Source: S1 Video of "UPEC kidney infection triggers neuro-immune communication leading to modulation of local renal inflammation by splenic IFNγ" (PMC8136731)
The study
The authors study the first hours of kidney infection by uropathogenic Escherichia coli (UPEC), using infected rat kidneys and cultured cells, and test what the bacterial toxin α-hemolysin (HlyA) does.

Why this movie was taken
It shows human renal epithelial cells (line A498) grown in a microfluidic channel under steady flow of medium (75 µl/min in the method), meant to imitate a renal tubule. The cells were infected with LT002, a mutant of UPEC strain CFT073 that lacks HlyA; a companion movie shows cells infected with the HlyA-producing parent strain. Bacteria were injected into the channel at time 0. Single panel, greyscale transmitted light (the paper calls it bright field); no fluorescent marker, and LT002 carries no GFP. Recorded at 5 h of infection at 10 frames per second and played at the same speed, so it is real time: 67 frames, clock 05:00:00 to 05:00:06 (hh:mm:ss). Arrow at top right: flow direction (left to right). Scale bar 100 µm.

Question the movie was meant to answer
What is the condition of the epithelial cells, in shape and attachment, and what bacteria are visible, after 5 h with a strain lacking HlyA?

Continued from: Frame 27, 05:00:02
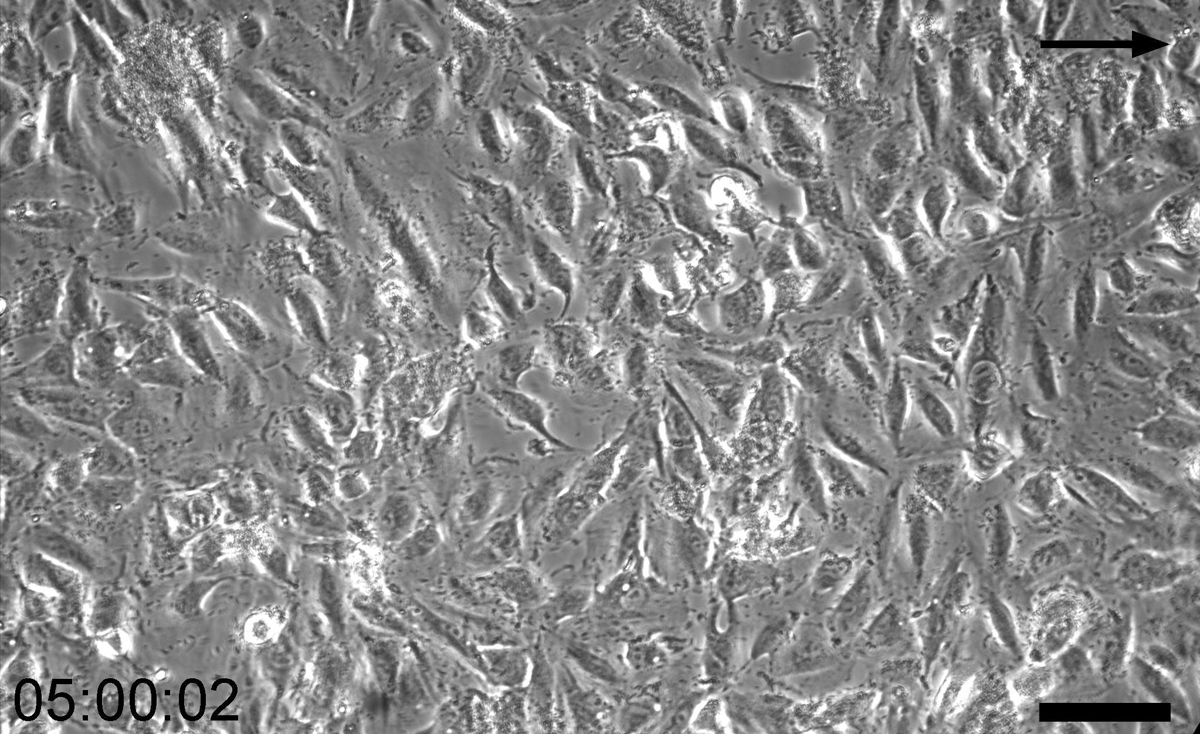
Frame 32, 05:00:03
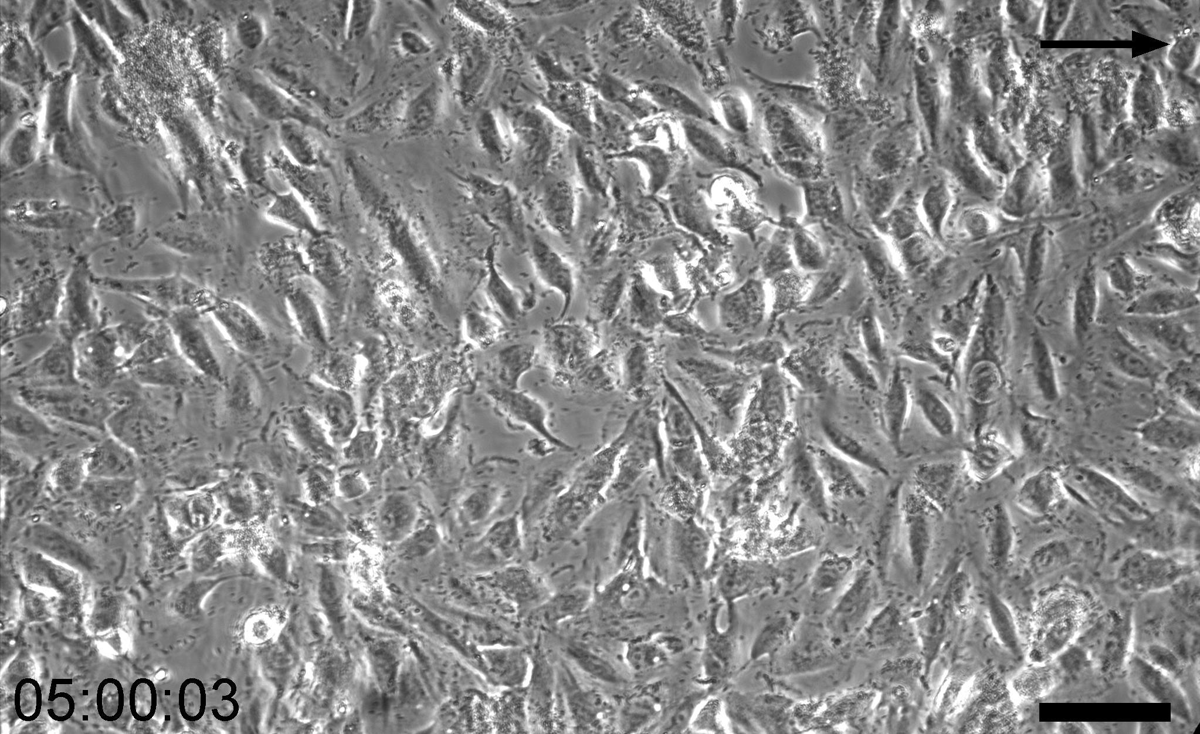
The epithelium stays attached over this half second, and I see no cell rounding up, releasing or bursting, while loose bacteria pass over the downstream cells at some 45 µm/s. Cells and fixed rods thus keep their grip in a flow that moves unattached bacteria more than 20 µm in the same time.

On that side, one long spindle-shaped cell has a round, sharply bordered body about 25 µm across at its middle, with dark curved bars within its outline. Bacteria cross it in nearly straight paths at about the usual speed, instead of bending around it as they do at the bright heap. That suggests a low body, which favours a large vacuole or a swollen nuclear region in a spread cell over a rounded cell perched on top. The bars might be LT002 on or inside it, or folds and internal membranes; transmitted light cannot decide. The body keeps its size and place, so it is not visibly swelling now, and the cell's tapered ends remain fixed. Injury here, if that is what this is, has not yet broken attachment.

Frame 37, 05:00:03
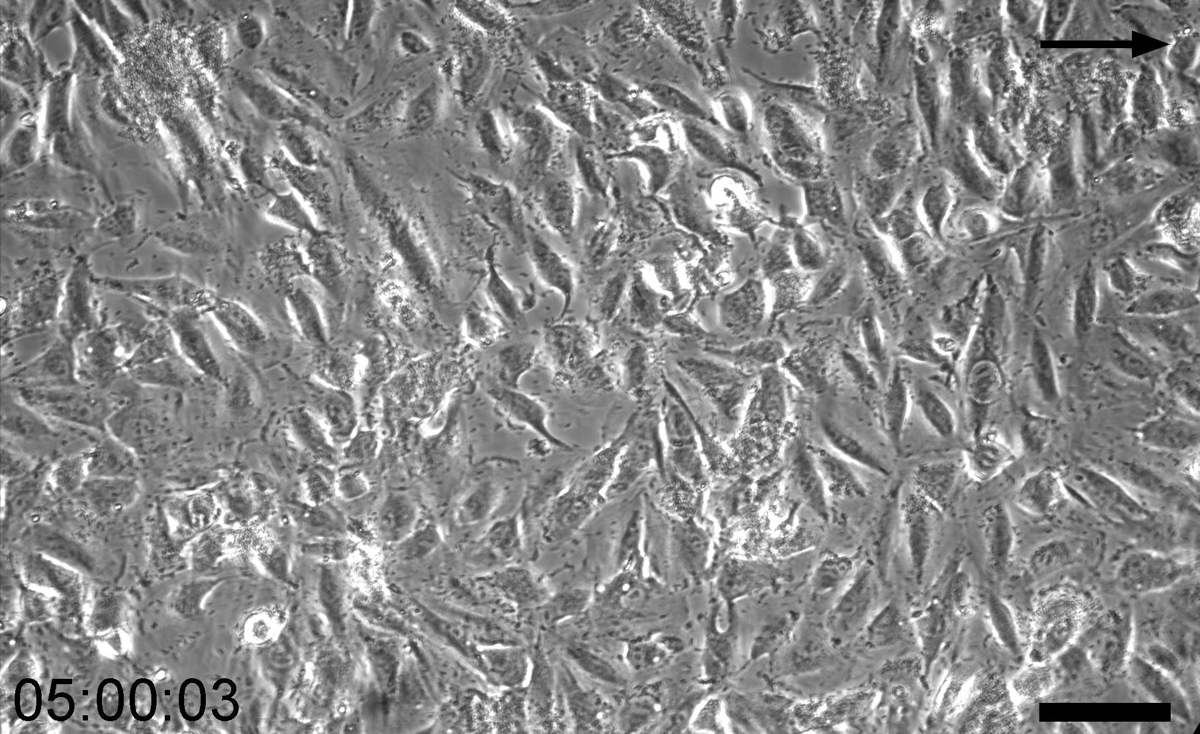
The epithelium shows no clear change over this half second. Spread cells and granular coats keep their places as bacteria stream by, and the large round body in the long spindle-shaped cell neither swells nor shifts.

At the lower end of that cell sits a compact, bright-rimmed cell with curved dark folds inside and a pointed, angular outline. Bacteria approaching its upper side veer around it, so it stands higher than the flat cells beside it. It has probably pulled in its margins while a few adhesions still hold its corners, as cells do early in detachment or death. A dividing cell would usually look smoother and rounder, though it cannot be excluded. The flat cells around it keep sharp edges, so any injury here is again local.

The lack of visible blebbing over such intervals is weak evidence: in other cells a bleb takes several seconds to tens of seconds to grow. The cells' spread shape after five hours says more about their tolerance of LT002.

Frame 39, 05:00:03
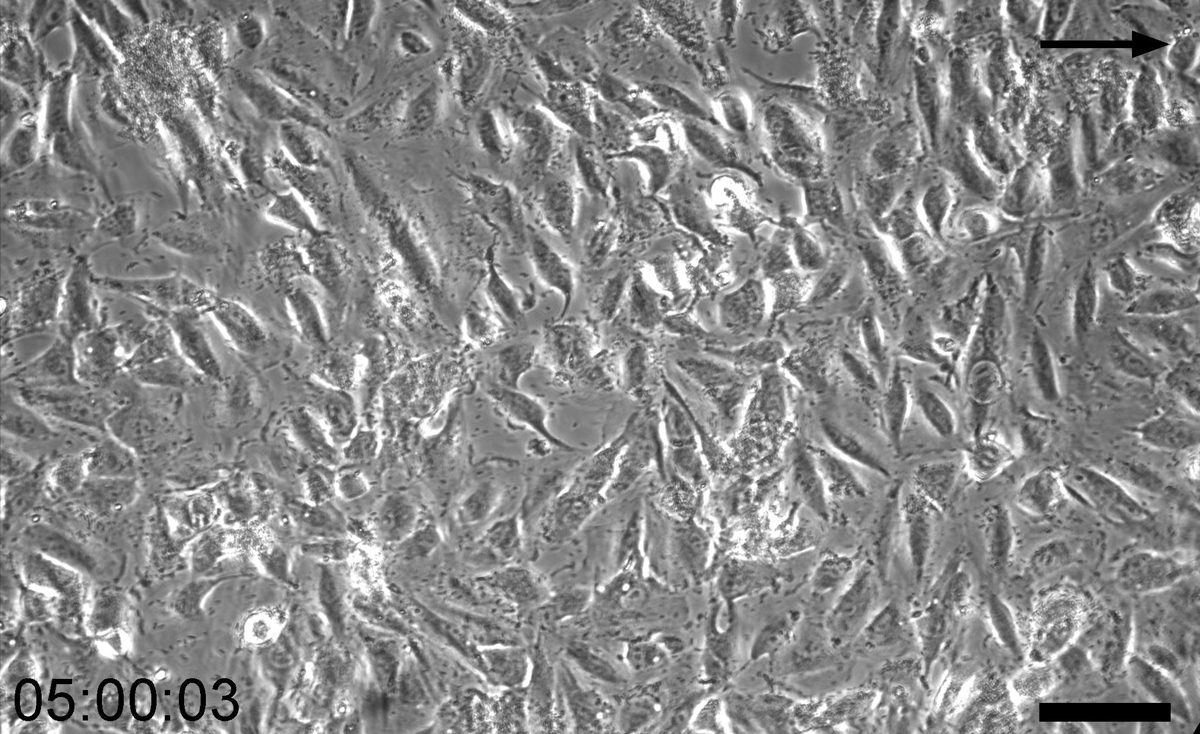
The epithelium shows no clear change over these 0.2 s. Spread cells, the large round body, the angular cell below it and the granular coats all keep their places, while loose rods move on by about 8 µm.

Against that traffic, some LT002 stays gathered along cell borders on the downstream side. Short dark rods remain beside the edges of one spindle-shaped cell while fewer can be made out over its dark body, though rods would be harder to see there. A neighbouring spindle-shaped cell seems to have rods along its border too, but most of those are only passing. The margin of a raised cell probably offers slower fluid and more surface to grip, and daughters of the first settlers may have filled it in. The fringed cell remains slender and sharp-edged, so close contact with many rods has not visibly made it retract.

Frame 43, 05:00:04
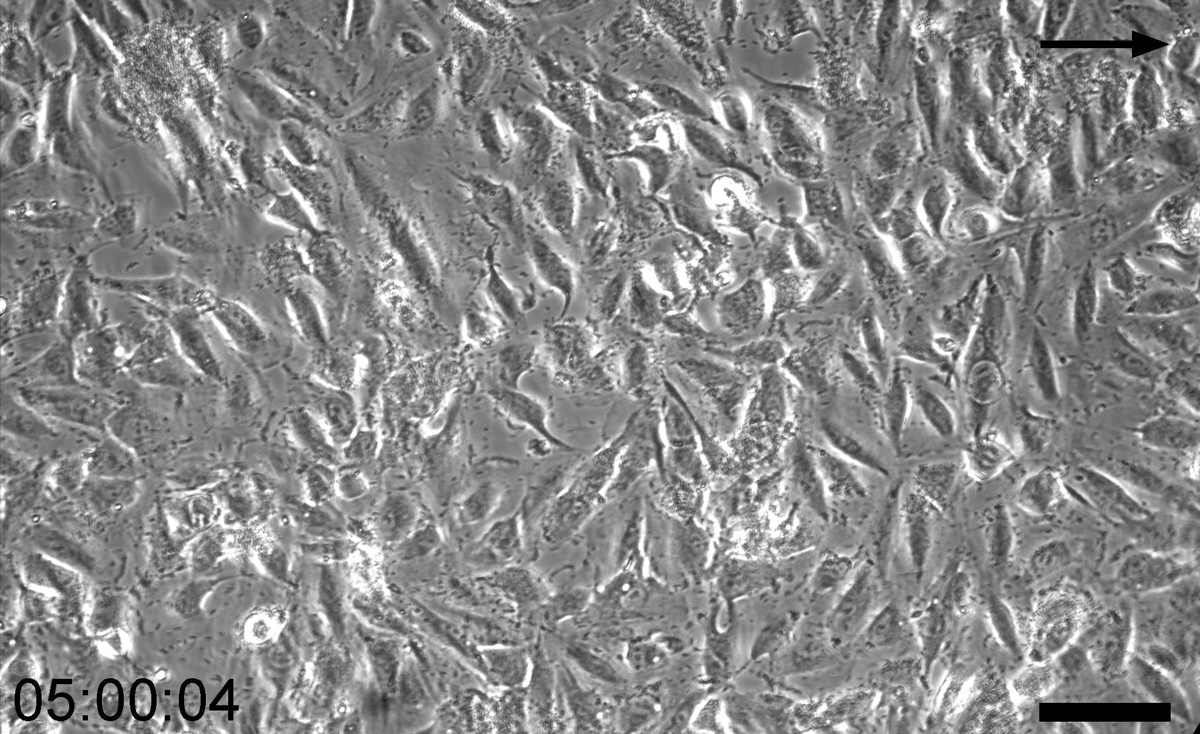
The epithelium shows no clear change over these 0.4 s. On the upstream side, a rounded cell with a bright halo and a small grainy centre neither shifts nor bursts. Bacteria part on either side of it and converge again downstream, so it stands up in the flow and must be firmly tethered, probably by a few adhesions or retraction fibres after it drew in its body, as a dying or a dividing cell would.

On the broad, thin sheet of cell or bare floor beside it, most single rods are drifting, many more slowly than elsewhere, as expected close to an obstacle. One dotted row of about six rods stays put there while the others pass, so it is attached.

Near a group of raised cells in the same region, one curved row, roughly 30 µm long, appears broken into short, rod-like segments and also holds its shape. That favours LT002 daughters lying end to end after division, at least here. Other threads look unbroken, so some filamentous bacteria remain possible, and bacteria lined up along a cell edge could look similar.

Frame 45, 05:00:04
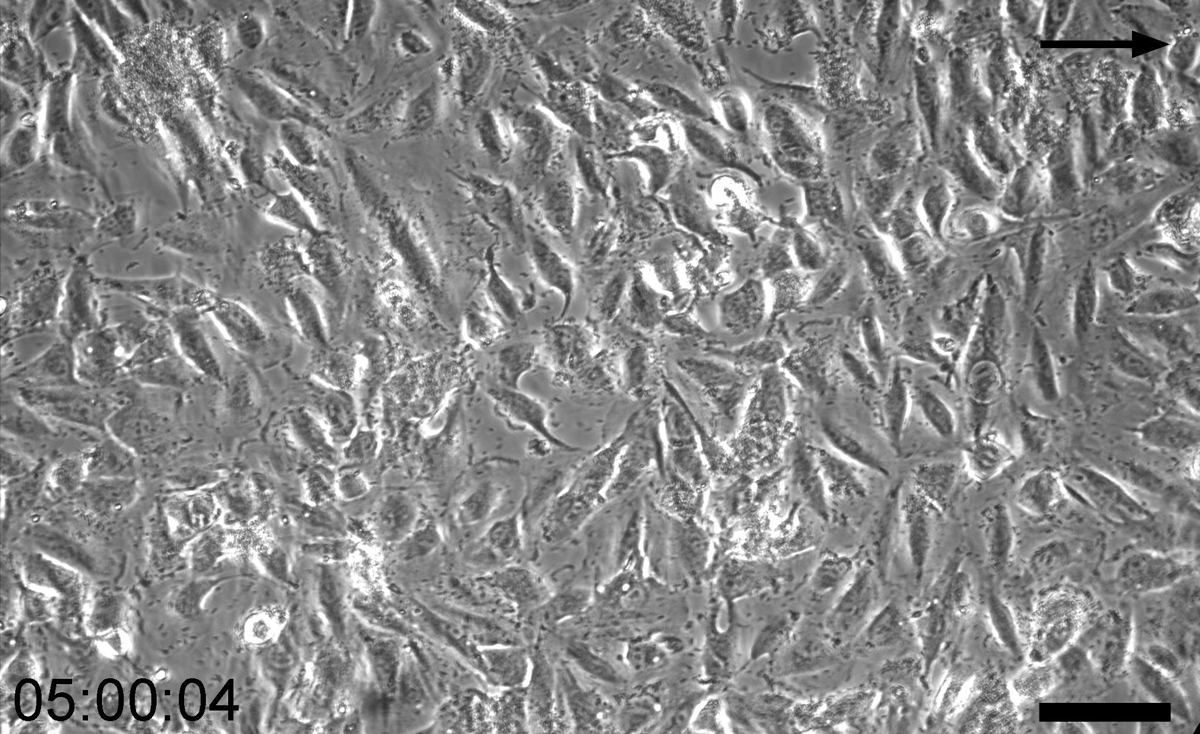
The epithelium shows no clear change over these 0.2 s. Spread cells, the bright heap and the large round body all hold their places, and loose rods advance by roughly 10 µm.

The bacteria that can be seen are mainly those near the surface, attached or drifting. In a narrow channel, medium at 75 µl/min probably runs at about a millimetre per second in mid-stream, so rods carried at some 50 µm/s must be in the slow layer within a few micrometres of the cells. Bacteria higher up would cross much of this field between frames, blurred and out of focus. With no new bacteria injected for hours, the drifting rods probably include many daughters released from attached LT002; in the same kind of channel, parent-strain microcolonies shed bacteria steadily (PMC10117878).

Below the heap, a slender dark body lies in line with a few small bright beads, spanning roughly 25 µm. These could be membrane beads on a thin process left as a cell pulled in, or vesicles or debris. They stay lined up under flow, so something anchors them, but the spread cells beside them show no matching retraction.

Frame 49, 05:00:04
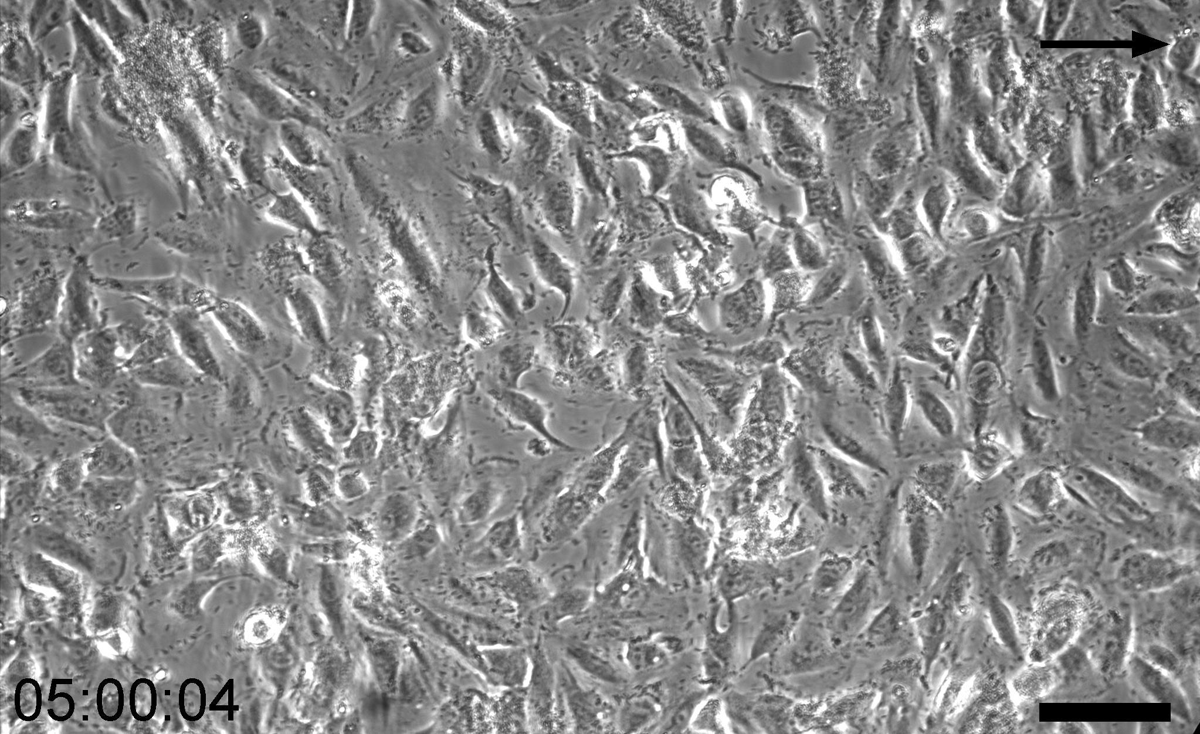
The epithelium shows no clear change over these 0.4 s, as bacteria keep flowing through the region. On the upstream side, the haloed rounded cell stays tethered beside its thin sheet, and the segmented row of rods near the raised cells keeps its curve, which again suggests joined or closely attached LT002.

A few tens of micrometres from that rounded cell, a bright-edged, angular cell surrounds a compact round body with curved internal bars and adjoins a dense granular patch. It resembles the angular cell described downstream, so partial retraction with folding or vacuolation is probably recurring in scattered cells. The body could also be a nucleus seen in a thickened cell, and without uninfected cells I cannot assign it to LT002.

Flat cells nearby remain spread, with rods attached at their borders and others sliding past at around 30 µm/s. That contrast fits uneven cell injury within a mostly attached layer, not a collapse of the whole epithelium.

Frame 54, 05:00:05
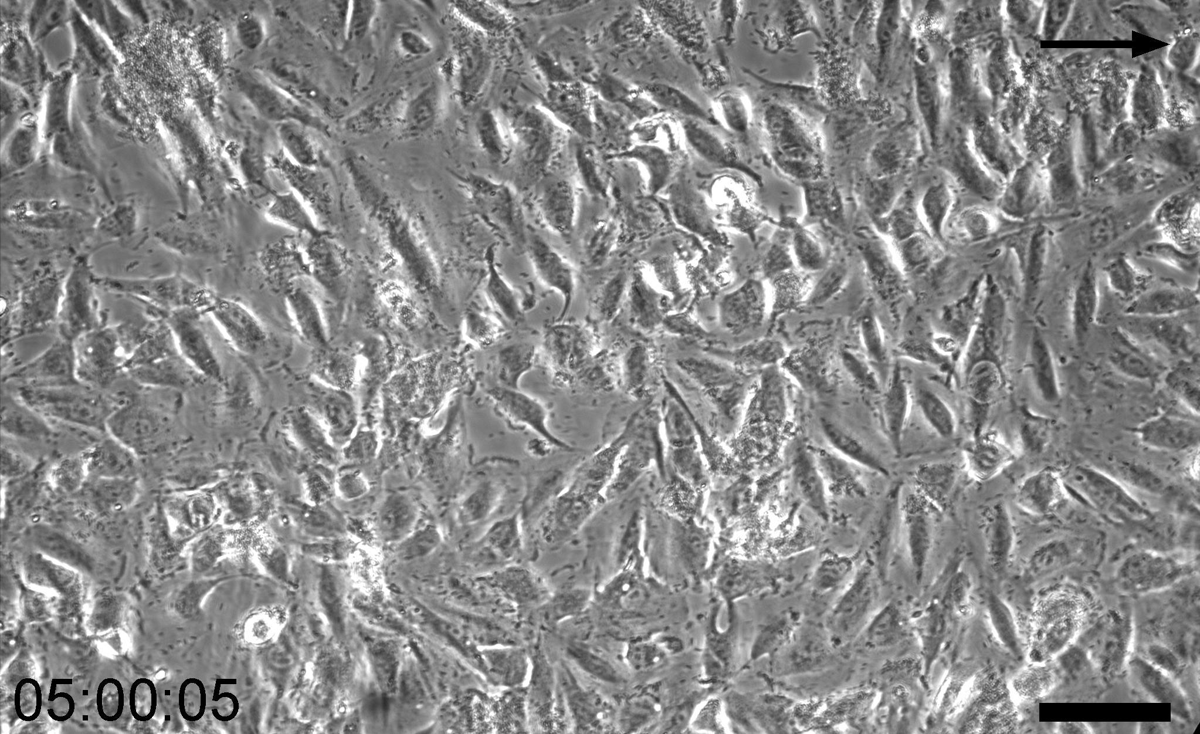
The epithelium shows no clear change over this half second. On the upstream side, the haloed rounded cell and the angular cells keep their places, while most single rods on the thin areas between them slide downstream at roughly 35 µm/s.

Cell shape differs within this region. A few cells are very thin and broad, with a faint oval nucleus and rods over or around them, while close neighbours are narrow, thicker and bright-edged. A small four-cornered cell with a bright rim has fairly straight sides, probably because adhesions or neighbours hold its corners while its cortex pulls between them.

Spindle shape alone is not a sign of health. A498 cells under this flow without bacteria were reported as confluent, with about 91% viable (PMC10117878), so slender cells and gaps could reflect partial retraction during infection as well as sparse growth here. Without the starting layer, the safer conclusion is that most cells remain attached and elongated or spread, not that they are unharmed.

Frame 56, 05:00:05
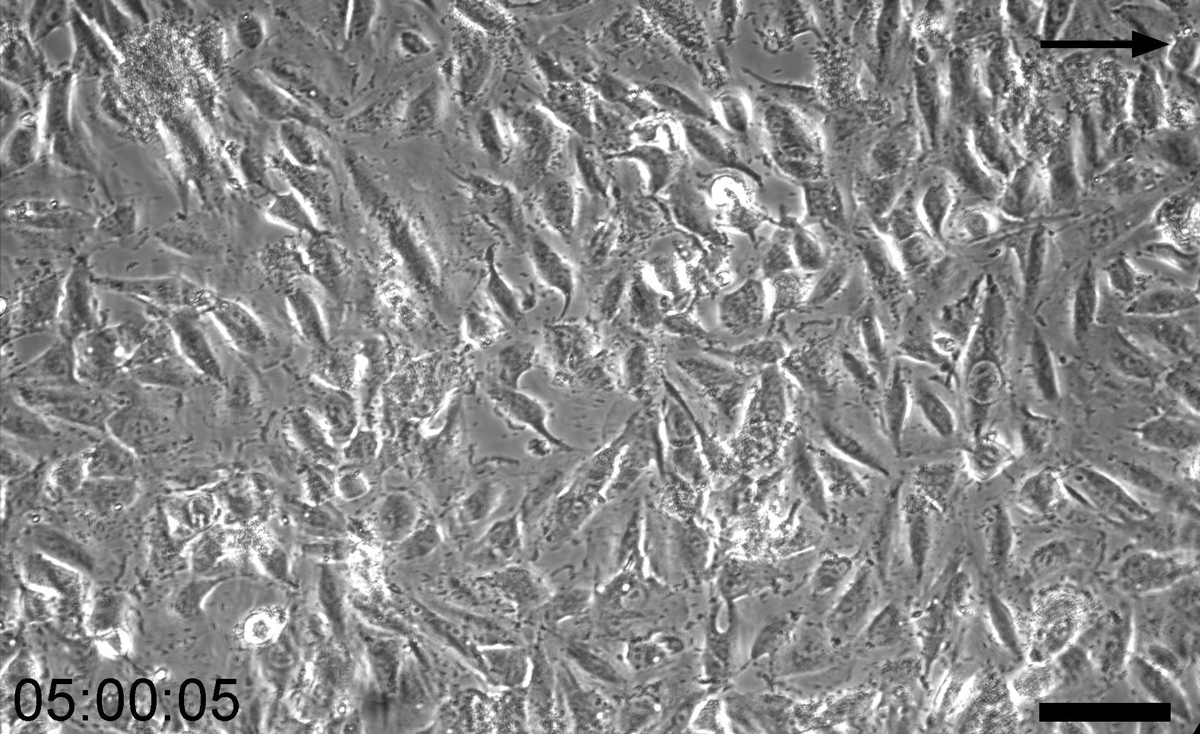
The epithelium shows no clear change over this 0.2 s. On the upstream side, cell margins, the haloed rounded cell and granular patches keep their places, while loose rods move several micrometres downstream.

LT002 seems to hold to cells better than to bare floor here. Small gaps with sharp, smoothly curved borders contain few rods, and most of those are drifting through, whereas the bacteria that stay are mainly on or against cells. In the central gap too, rods cross the open floor and only those at its edges remain. UPEC fimbriae bind sugars on host cells in other work, and such binding would not need HlyA. Raised cells also slow the nearby fluid, however, and a gap that opened recently would have had less time to be colonised, so the pattern does not prove a preference for host receptors.

The edges of thin cell sheets are hard to see in transmitted light, so some of what looks like open floor may still be cell.

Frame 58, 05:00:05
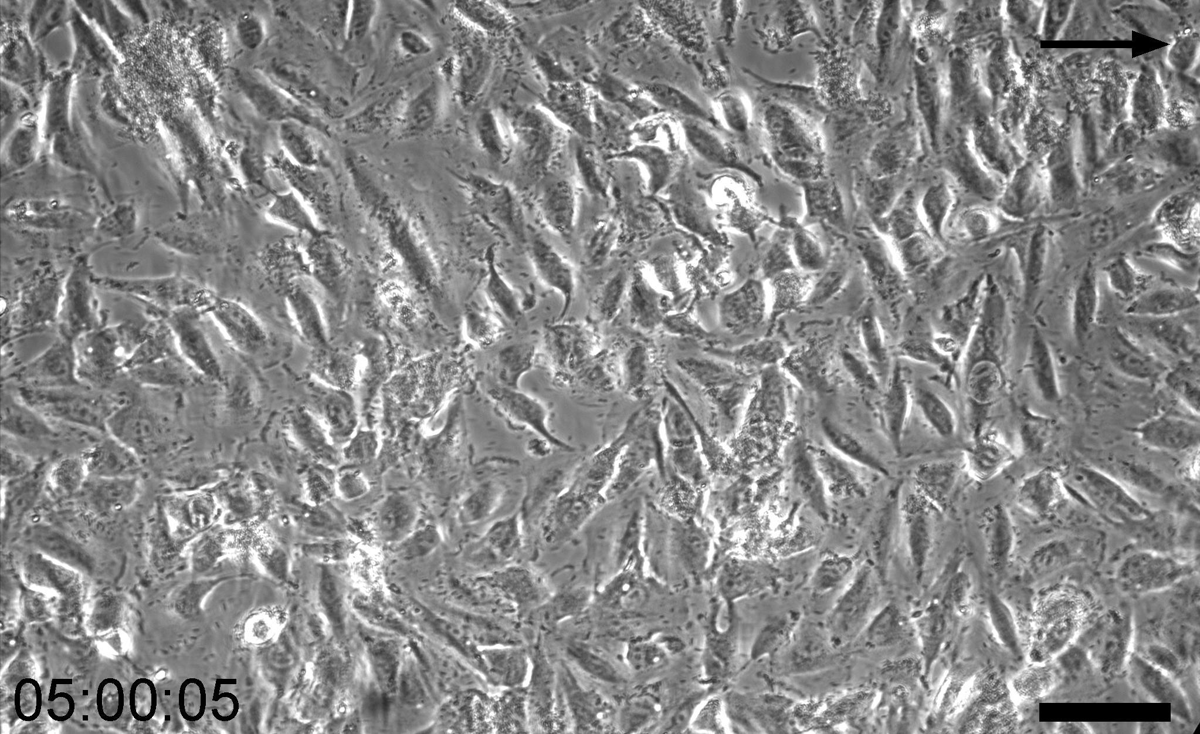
The epithelium shows no clear change over this 0.2 s, while LT002 streams across the central gap. The spindle-shaped cell keeps its thin tail fixed, but some twenty rods over the floor beside it move downstream, typically at 50 to 60 µm/s and so by more than 10 µm.

Many of these moving rods lie roughly along the flow. Rods turned end over end by shear spend most of each turn close to the flow direction, so this alignment is expected of drifting bacteria and does not show how LT002 would attach to floor. Their range of speeds, from about 10 to nearly 90 µm/s, probably reflects different heights above the floor, with some of the slowest perhaps touching it now and then.

The compact clump near the spindle cell's tail is not displaced. It is about 15 µm across with bright and dark grains, so it could be a bacterial cluster or a shrunken cell or cell fragment, with or without bacteria.

